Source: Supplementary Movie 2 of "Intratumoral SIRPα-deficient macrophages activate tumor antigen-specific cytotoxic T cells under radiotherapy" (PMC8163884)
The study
The authors work with mouse colorectal (MC38) and pancreatic (Pan02, KPC) tumours, treat them with local X-rays, and test what the macrophage receptor SIRPα does in the response of the tumour and its immune cells.

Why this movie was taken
It belongs to the tests of T cells expanded in culture. Lymphocytes taken from MC38 tumours were cultured with Sirpα-/- bone marrow-derived macrophages that had been loaded with MC38 tumour material. The resulting CD8+ T cells were then put with cultured MC38 cells at 1 MC38 cell to 3 T cells. One greyscale camera view, no colour markers visible; no labels, clock or scale bar in the frames shown, and nothing says which cell is which type. Images were captured every 10 s over 3 h; the file has about 319 distinct frames, fewer than that would give, so the interval between shown frames is uncertain.

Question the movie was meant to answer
What do the MC38 cells and the added T cells do when cultured together, and does either change in shape, number or condition over time?

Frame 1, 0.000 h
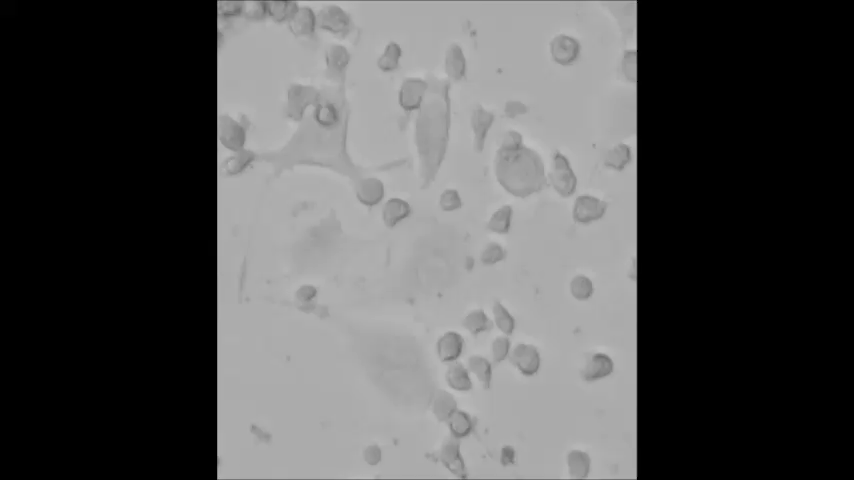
This co-culture tests whether CD8+ T cells expanded from MC38 tumours, on SIRPα-deficient macrophages carrying MC38 material, can recognise and kill the tumour cells they came from. SIRPα normally restrains macrophages when it binds CD47, so its loss may improve their uptake and presentation of tumour antigen. In other systems, a CD8+ T cell crawls over a target, scanning its MHC class I; if its receptor finds a matching peptide, it stops, forms a synapse and delivers perforin and granzymes, and the target then retracts, rounds and blebs within minutes to hours.

No marker separates the two populations, so I assign them by form. The large, thin cells gripping the dish, one of them drawn out into several long processes, are probably MC38. The many smaller, compact cells are probably T cells; several are pear-shaped or tapered, as expected of activated, crawling lymphocytes.

Contact has already begun: small cells sit on or against the branched cell and its processes, and others abut the elongated cell beside it. Most spread cells still look attached, with smooth outlines. One large cell is already rounded with a small cell against it; it could be injured, dividing or poorly attached. A single frame cannot show whether any contact is a killing synapse.

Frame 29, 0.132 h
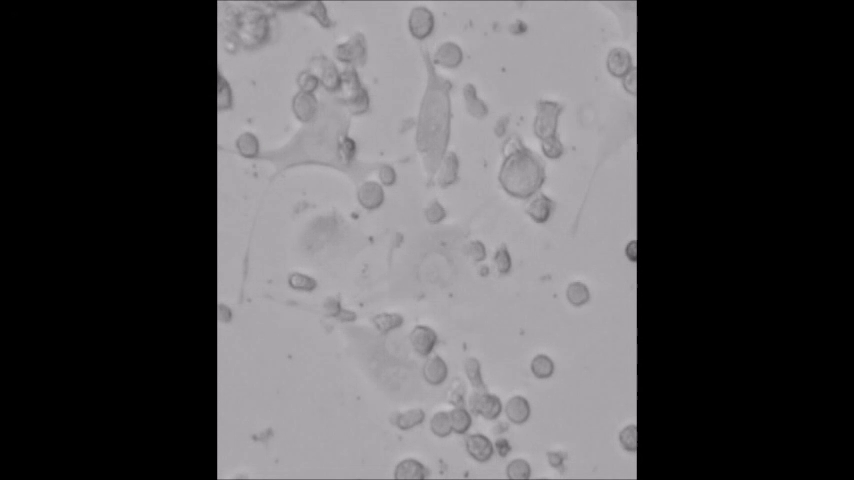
The small cells are patrolling while the large adherent cells hold their ground, which strengthens the T-cell assignment. Over about eight minutes, many small cells move more than their own length and switch between tapered, tailed and rounded forms. This fits amoeboid crawling, in which actin pushes the front forward and myosin pulls up the rear. Others, including an isolated round one, barely move and may be resting or poorly attached.

Contacts with the large cells vary. Several small cells now crowd the upper part of the branched cell and the edge of the broad, flat cell below, while visitors along the spindle cell come and go, as in scanning. The rounded large cell keeps a partner at the same pole throughout, the best candidate for a stable synapse, but its body stays intact.

No spread cell collapses. A swollen, granular body in the crowded corner could be a dying cell, though its type and history are unclear.

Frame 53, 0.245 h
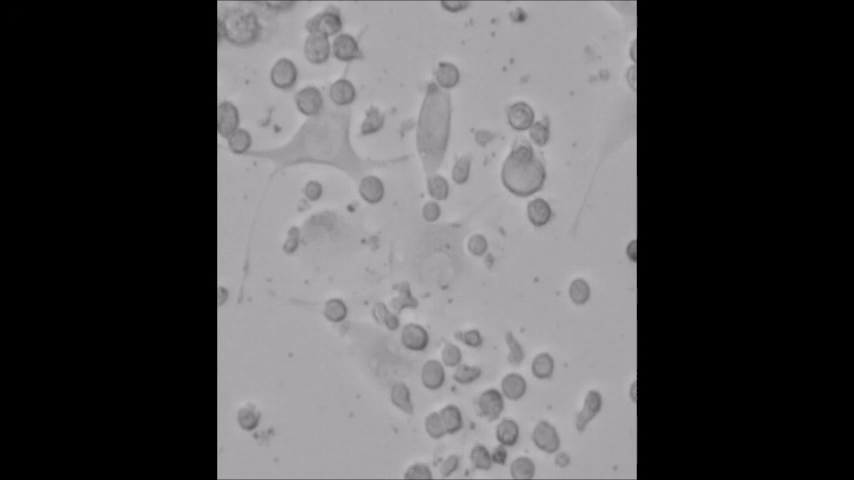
The spindle cell is pulling in its upper process, the first clear shape change in a probable MC38 cell. The long, thin extension shortens over several minutes to a blunt, dark tip, while the body stays smooth and anchored. A round small cell stays beside this tip and moves down with it, suggesting sustained contact. Loss of adhesion with actomyosin contraction would explain the retraction. It could be an early response to T-cell attack, but ordinary tumour-cell motility can look the same, and there is no blebbing or lysis.

Around the branched cell, the crowd loosens and two small cells remain at its upper margin; its processes persist, so this looks like scanning rather than a completed kill. The rounded large cell also stays intact, though its persistent polar "partner" could instead be its own bleb.

Below, tapered cells weave among rounder ones. The local rise in number includes arrivals from outside the view, so it need not mean proliferation.

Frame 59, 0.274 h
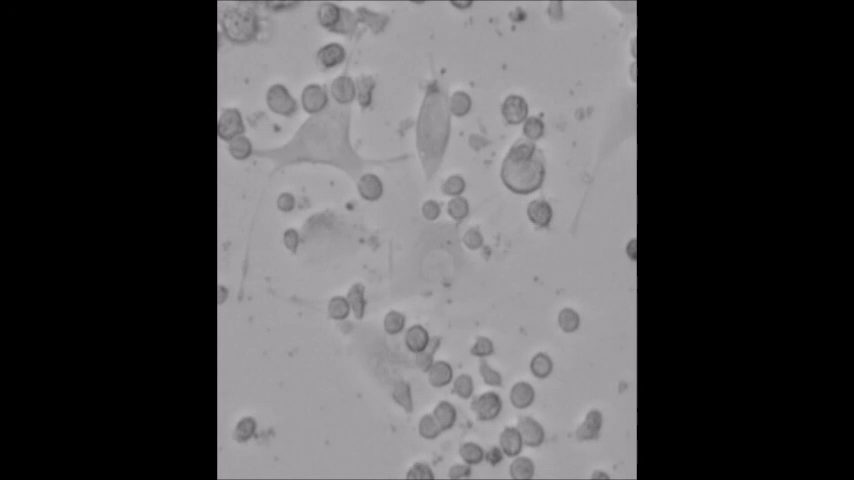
The small cells keep scanning, and contacts with the probable MC38 cells turn over within about two minutes without visible injury. At the spindle cell, the round neighbour leaves the retracted tip and slides onto the upper flank, while the cell at the lower point moves off. This weakens my earlier suggestion of sustained contact at the tip. The tip holds its position, with a thin strand now visible beyond it, probably a retraction fibre still stuck to the dish. The smooth, anchored body favours a partial, perhaps ordinary, withdrawal over a killing response.

The branched cell's upper margin is crowded again as an irregular, crawling cell and a rounder one close in, but its processes remain extended. A second small cell now touches the capped pole of the rounded large cell, which stays intact.

In the lower group, tapered cells reshape and slip between rounder ones, as expected of rapid actomyosin-driven crawling, while one close pair stays together; whether they are conjugated or dividing is unclear.

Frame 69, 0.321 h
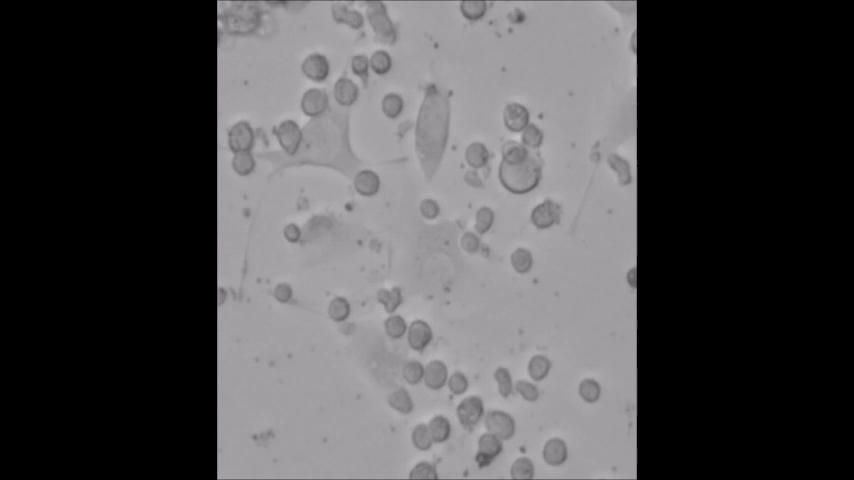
The added cells are still searching rather than visibly killing: over about three minutes, contacts form and break while the probable MC38 cells keep their shape. The spindle cell has lost its flank visitor, which stayed round as it moved away, and its body remains smooth and anchored. The contact was therefore brief and left no visible damage.

The branched cell's contacts last longer. Two round cells stay at its upper margin and one at its lower corner, while another slides onto its shoulder; the irregular crawler has left. Longer dwell could mean antigen recognition, but its processes stay extended.

In the lower group, two cells repeatedly narrow into dumbbells and re-extend without splitting, and a third flattens into a triangle and rounds up again. This supports actomyosin-driven crawling rather than division or death. Several round cells, however, shift in roughly the same direction without polarising, probably because they are loosely attached and drifting, so my earlier notes should not equate all displacement with patrolling.

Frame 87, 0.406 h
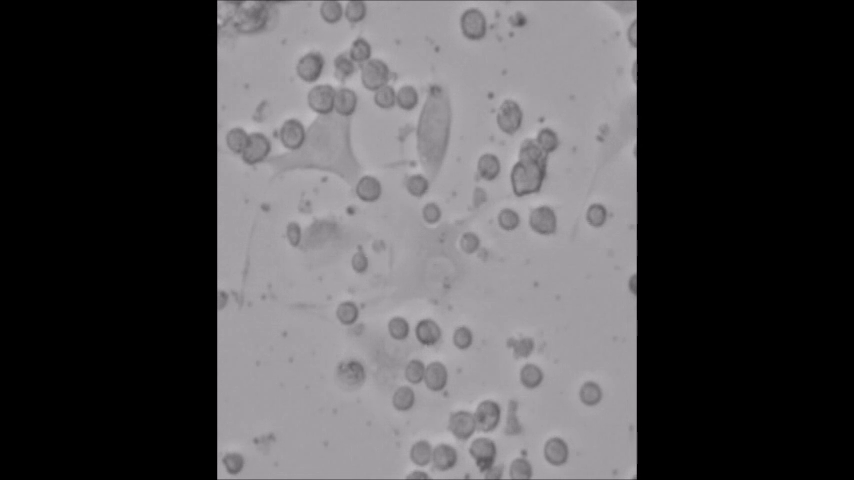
The rounded large cell has abruptly contracted, the sharpest change so far in a possible tumour cell. It holds its smooth, swollen form until about 0.363 h, then within about a minute becomes smaller and angular, and stays that way. Its edge darkens instead of fading, so it has probably kept its contents; a ruptured cell should swell and pale. Sudden cortical actomyosin contraction fits better. Calcium entry through perforin pores could trigger it, and at least one small cell remains at its capped pole, but the cell was already rounded at the start, so prior injury or poor attachment is equally possible. The cap now looks more granular; whether it is a bleb or a partner remains open.

The attached cells do not follow. The spindle cell gains a round visitor at its lower point but stays smooth, and the branched cell keeps its processes despite persistent neighbours.

The added cells are losing polarity: elongated ones fall from about half at 0.28 h to about a third, and most travel less, so patrolling is slowing. Below, small cells still slide over one another, and a granular, rounded cell appears abruptly, probably having drifted in.

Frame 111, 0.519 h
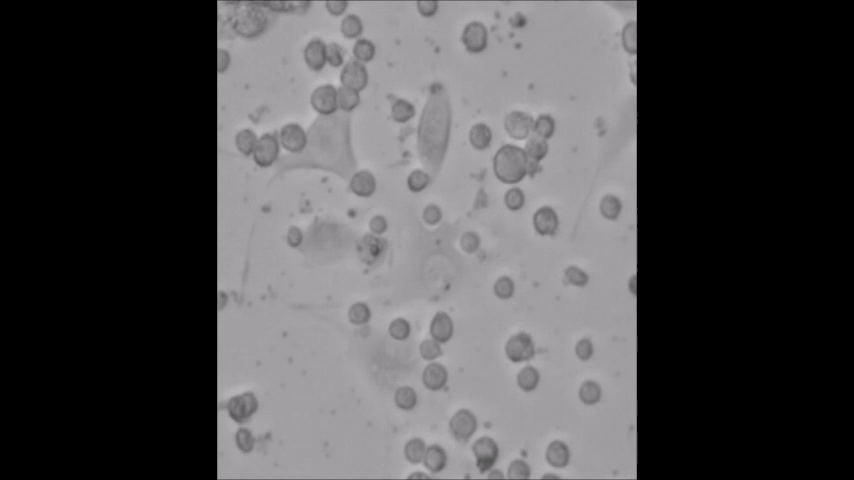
The rounded large cell re-inflates, which supports reversible contraction over rupture. It stays angular until about 0.443 h, becomes lobed, and by 0.481 h is a smooth sphere that holds its shape. A ruptured cell would not be expected to seal and reinflate this way, though renewed swelling of an injured cell remains possible. Recovery is only partial: the sphere is about a fifth narrower than at 0.132 h, so some volume may have been shed or passed into the cap. That cap now resolves into a small round cell plus a granular fragment, supporting a real partner, perhaps with bleb material.

Crawling continues among the added cells. In the lower group, one squeezes between two neighbours as a dumbbell, then rounds up as a single cell, so this was not division. An irregular crawler and a granular cell also travel several lengths past stationary neighbours, favouring active migration over shared drift. Another granular cell reaches the broad flat cell's edge; it could be a carried-over macrophage or a damaged cell.

The spindle cell keeps its lower visitor throughout, and the branched cell its upper pair, yet neither shows injury.

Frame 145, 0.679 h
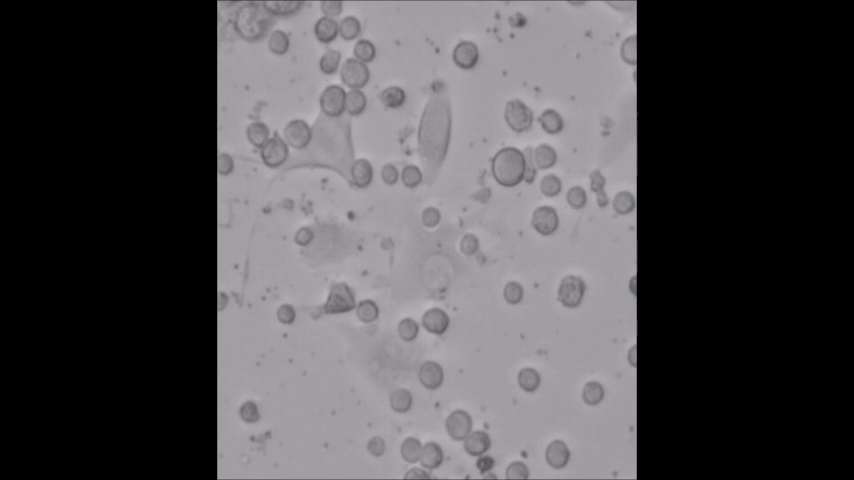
The added cells divide into fast travellers and long-staying neighbours, and neither group has visibly killed an attached cell. The granular cell at the broad flat cell's edge leaves, crosses beneath the spindle cell and exits the view within about eight minutes. That speed makes my suggestion of an adherent macrophage less likely; a motile leukocyte or a loosely floating damaged cell fits better. A dark, angular cell crawls up toward the flat cells and ends with a narrow extension, probably its trailing tail. On the opposite side, lobed cells taper, round up or stretch into dumbbells as they advance, supporting actomyosin-driven migration, though some round cells may be drifting.

The rounded large cell stays smooth and swollen. The granular body still caps its pole, but the nearby round cell now lies beyond it, so which one is the partner remains unclear.

The spindle cell's lower visitor has edged off its point, leaving no injury. The branched cell keeps its neighbours and its processes: prolonged contact is not yet lethal contact.

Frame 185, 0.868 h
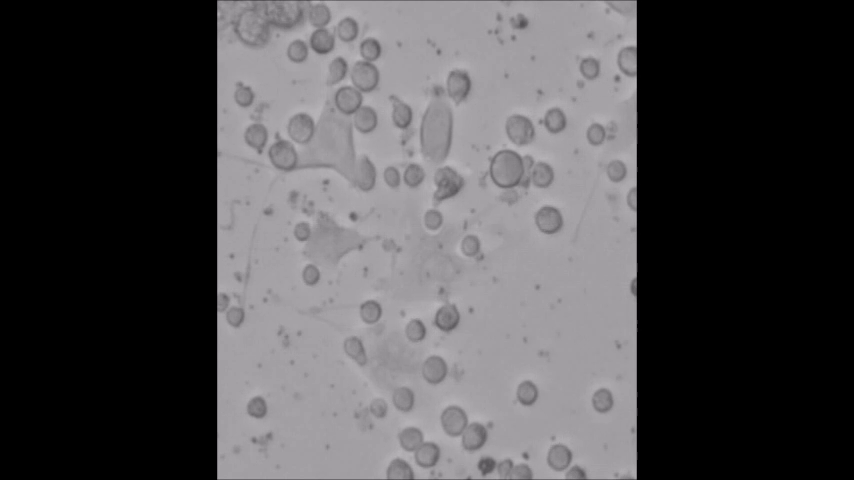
The spindle cell is shortening from both ends while crawling cells close on both of its poles, making it the likeliest tumour cell under active engagement. The dark, angular cell crosses about seven small-cell diameters, passes the hazy flat cell, then slows by roughly half near the spindle's lower point, where it keeps reshaping. The point stays long until about 0.807 h and is blunt by 0.868 h. At the upper end, a round cell arrives and tapers as the spindle's body begins to pull away from the dark granule at its old tip. Slowing suits a T cell that has received a receptor "stop" signal, but the crawler's large, ruffled form could also be a carried-over macrophage. The spindle body stays smooth, so this is loss of adhesion or contraction, not shown death.

The hazy flat cell also becomes angular, drawing out a pointed process after the crawler passes; contact-triggered contraction and ordinary spreading are both possible. The branched cell's lower-corner neighbour elongates along its edge, perhaps enlarging its contact, while the branched cell remains attached. The rounded large cell stays intact.

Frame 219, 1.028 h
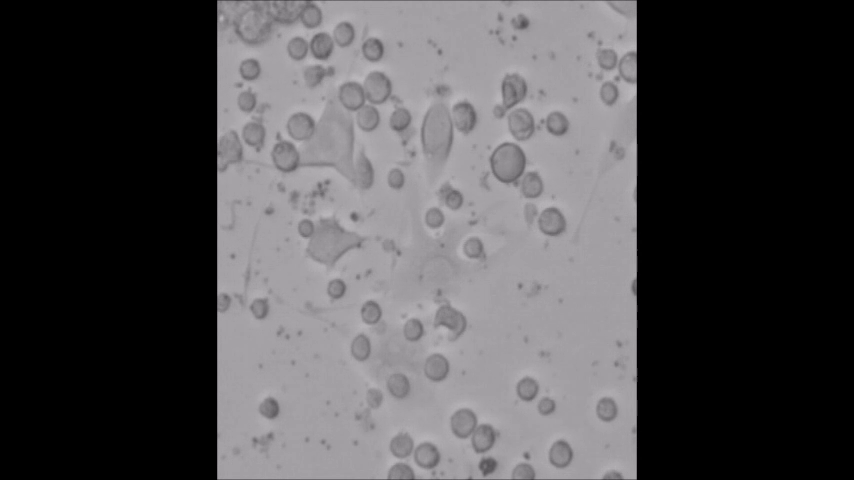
The spindle cell's two encounters diverge, and neither looks lethal. The dark, angular crawler leaves its lower point by 0.896 h, travels up past its flank, brushes a lobed cell and moves on, trailing a knobbed tail that resembles a uropod. This weakens my stop-signal reading and favours a motile, activated T cell over a macrophage. The cell at the upper tip instead slides onto the flank and stays there, the better candidate for sustained engagement. Beside it, the spindle's upper end draws nearly half a small-cell diameter away from the dark granule, which stays on the dish and is probably shed tip material. The lower end extends again as a pale point, so its blunting was reversible, as in ordinary motility.

The hazy flat cell gains a sharper, scalloped border and looks denser, probably contracting and thickening while still anchored. Beside the rounded large cell, the granular cap disperses and a pale body moves away; the cell stays smooth and a round neighbour remains, so the cap was probably debris or a loose fragment.

Below the spindle, a small round cell moves in and turns irregular and granular, through either blebbing or attached debris.

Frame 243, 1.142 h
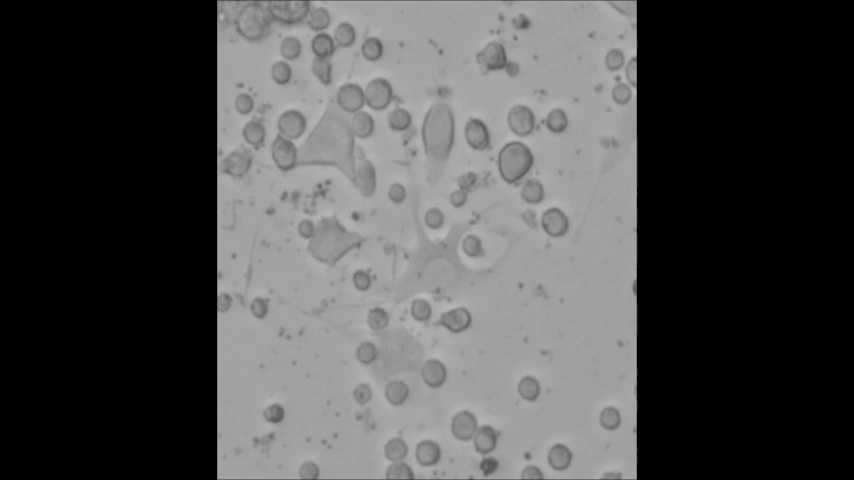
Two very thin, spread cells below the spindle cell are now pulling in and thickening, following the earlier contraction of the hazy flat cell. The larger one was almost transparent around its nucleus; over about seven minutes its body becomes denser and its edges bow inward between drawn-out processes, the shape actomyosin tension produces when the tips stay anchored. The second condenses into a compact, hazy patch. The spindle cell joins them more slowly, its body compacting inside darker edges above a pale tail. The small round cells keep their sharpness, so a focus shift is unlikely. Small round cells sit in the larger cell's new concavities and around the patch, so T-cell injury is plausible, but no cell blebs or lyses, and ordinary retraction remains possible.

The spindle's flank neighbour drifts clear, so it was not the lasting engagement I suggested. The dark crawler moves away, towing its round knob. Below the spindle, the granular cluster separates from an intact small cell, favouring attached debris over blebbing. The rounded large cell becomes slightly egg-shaped but stays whole.

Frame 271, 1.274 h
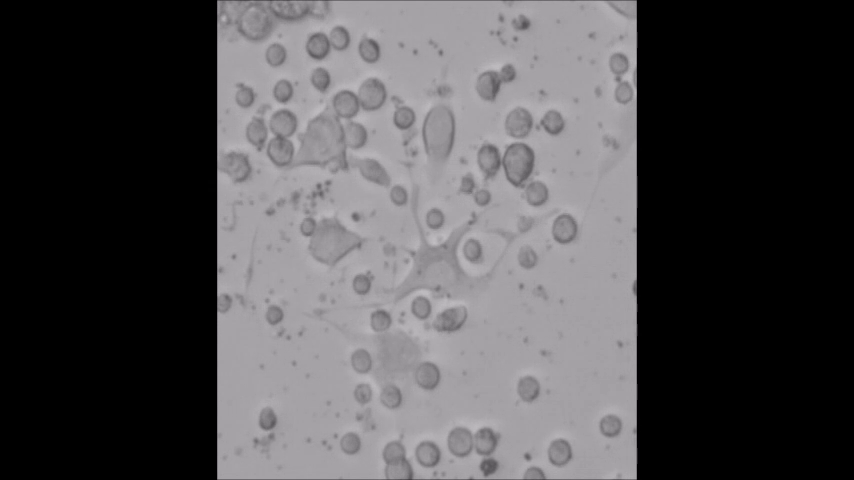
The branched cell suddenly contracts after more than an hour of contact, the strongest sign so far of an attached, probable MC38 cell responding to its neighbours. It keeps its broad triangular body until about 1.250 h; by 1.274 h it is narrower and denser, with a scalloped edge and small bulges at its lower corner. Actomyosin contraction with partial loss of adhesion would produce this, and the bulges may be early blebs. Round cells still press on its upper margin and both flanks, so delayed T-cell killing is plausible, but it remains anchored and could recover, as the rounded large cell did. The lower-corner neighbour peels away and becomes tapered, showing that it is a separate cell.

The thin, spread cell below the spindle keeps thickening between its long processes, so its contraction is sustained. The rounded large cell becomes pear-shaped, and the oval cell that left the spindle's flank reaches it by about 1.255 h, moving from one target to the next as a searching T cell would. The dark crawler reverses, with its knob swinging to the new rear, as a trailing attachment would. The spindle cell, now smooth and rounded at its upper end, stands well clear of its old tip.

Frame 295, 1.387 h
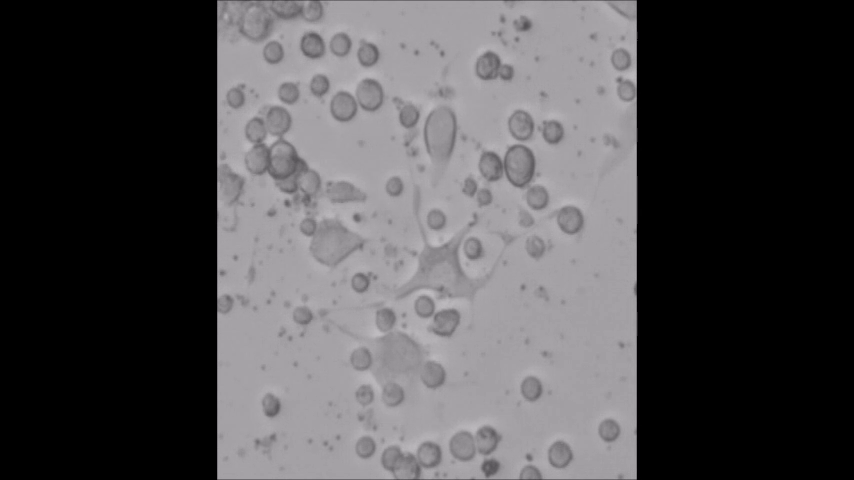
The branched cell, a probable MC38 cell, loses its grip and collapses, the strongest evidence so far of delayed tumour-cell injury. Its upper corner lets go by 1.292 h, leaving a finger-like bulge. By 1.330 h its triangular body has become a dark-edged sphere, as expected when adhesions release and cortical actomyosin contracts. Overlapping round outlines then appear, with dark, lumpy material beneath; these could be large blebs, T cells lying over it, or both. Killing by perforin and granzymes would fit, but lysis is not shown, and detachment with recovery remains possible.

The upper pair of round cells stays behind as the body recedes, so they were not firmly bound as I implied. The flank cell instead follows the remnant and, with the left-hand neighbours, remains in the cluster, making these better candidates for engaged T cells.

The hazy cell below the spindle thickens further among round neighbours, while the rounded large cell returns to a smooth oval. The spindle cell holds its shape.

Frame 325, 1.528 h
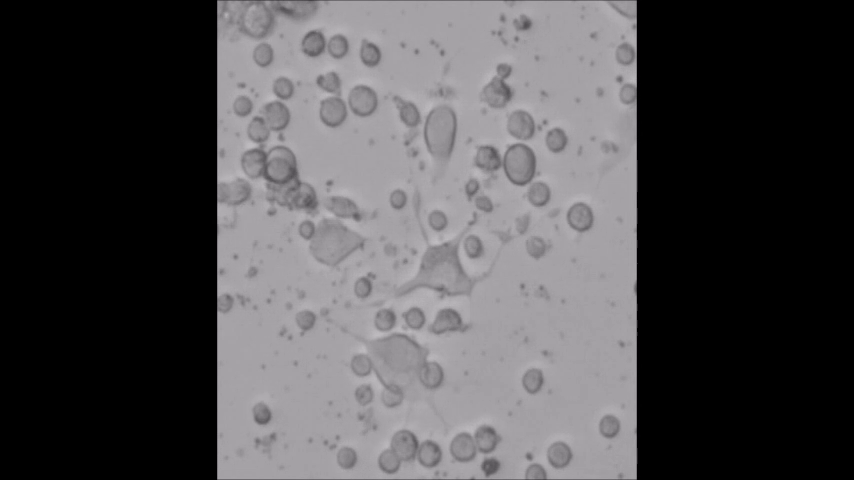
The collapsed branched cell is failing to recover, which strengthens the case for tumour-cell death. Over about eight minutes its remains stay tethered, with a clear, thin-walled balloon on top and an increasingly lumpy fringe below. Blebs form where membrane detaches from the actin cortex and cytoplasm pushes out, so a dying cell fits best; the round body overlapping the balloon could be a T cell. The flank cell also turns granular, so it may be blebbing or coated with debris rather than a healthy killer. Perforin and granzyme delivery remains inferred.

The hazy cell farther below the spindle sharpens from about 1.434 h into a dense polygon, with thin fibres still anchoring it and round cells on its edges. Its branched neighbour also narrows further. Both are contracting without blebbing, so injury is unproven.

The rounded large cell stays smooth, but its dark-edged neighbour roughens, through ruffling or blebbing. The knobbed crawler reverses and becomes irregular, its knob trailing again. The spindle cell is unchanged.

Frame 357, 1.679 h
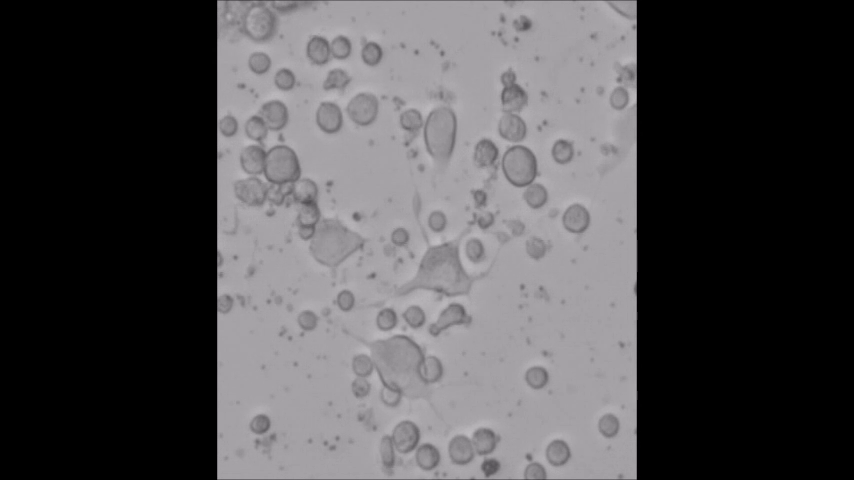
The branched cell's remnant is consolidating rather than breaking apart: by 1.679 h its balloon and the round body overlapping it have become one large, smooth, dark-edged sphere, and the lumpy fringe has shrunk. The inner outline was therefore probably part of the tumour cell, not the T cell I suggested. Swelling of an injured cell could produce this, but so could a bleb refilled and bounded by new actin cortex, so death is less certain than I implied.

Cells gather at its base. The oval neighbour flattens almost to invisibility by 1.580 h, leaves a dark granule behind, then slides across the flat cell's corner and rounds up beside the flank cell, as a crawling leukocyte could. The flank cell now looks smoother, favouring shed debris over blebbing.

The tailed cell near the spindle drops its tail fragment, rounds up and comes against the spindle's flank, which stays smooth. The knobbed crawler swings its body around the knob and reaches the rounded large cell's upper neighbour. The contracted cells below remain anchored.

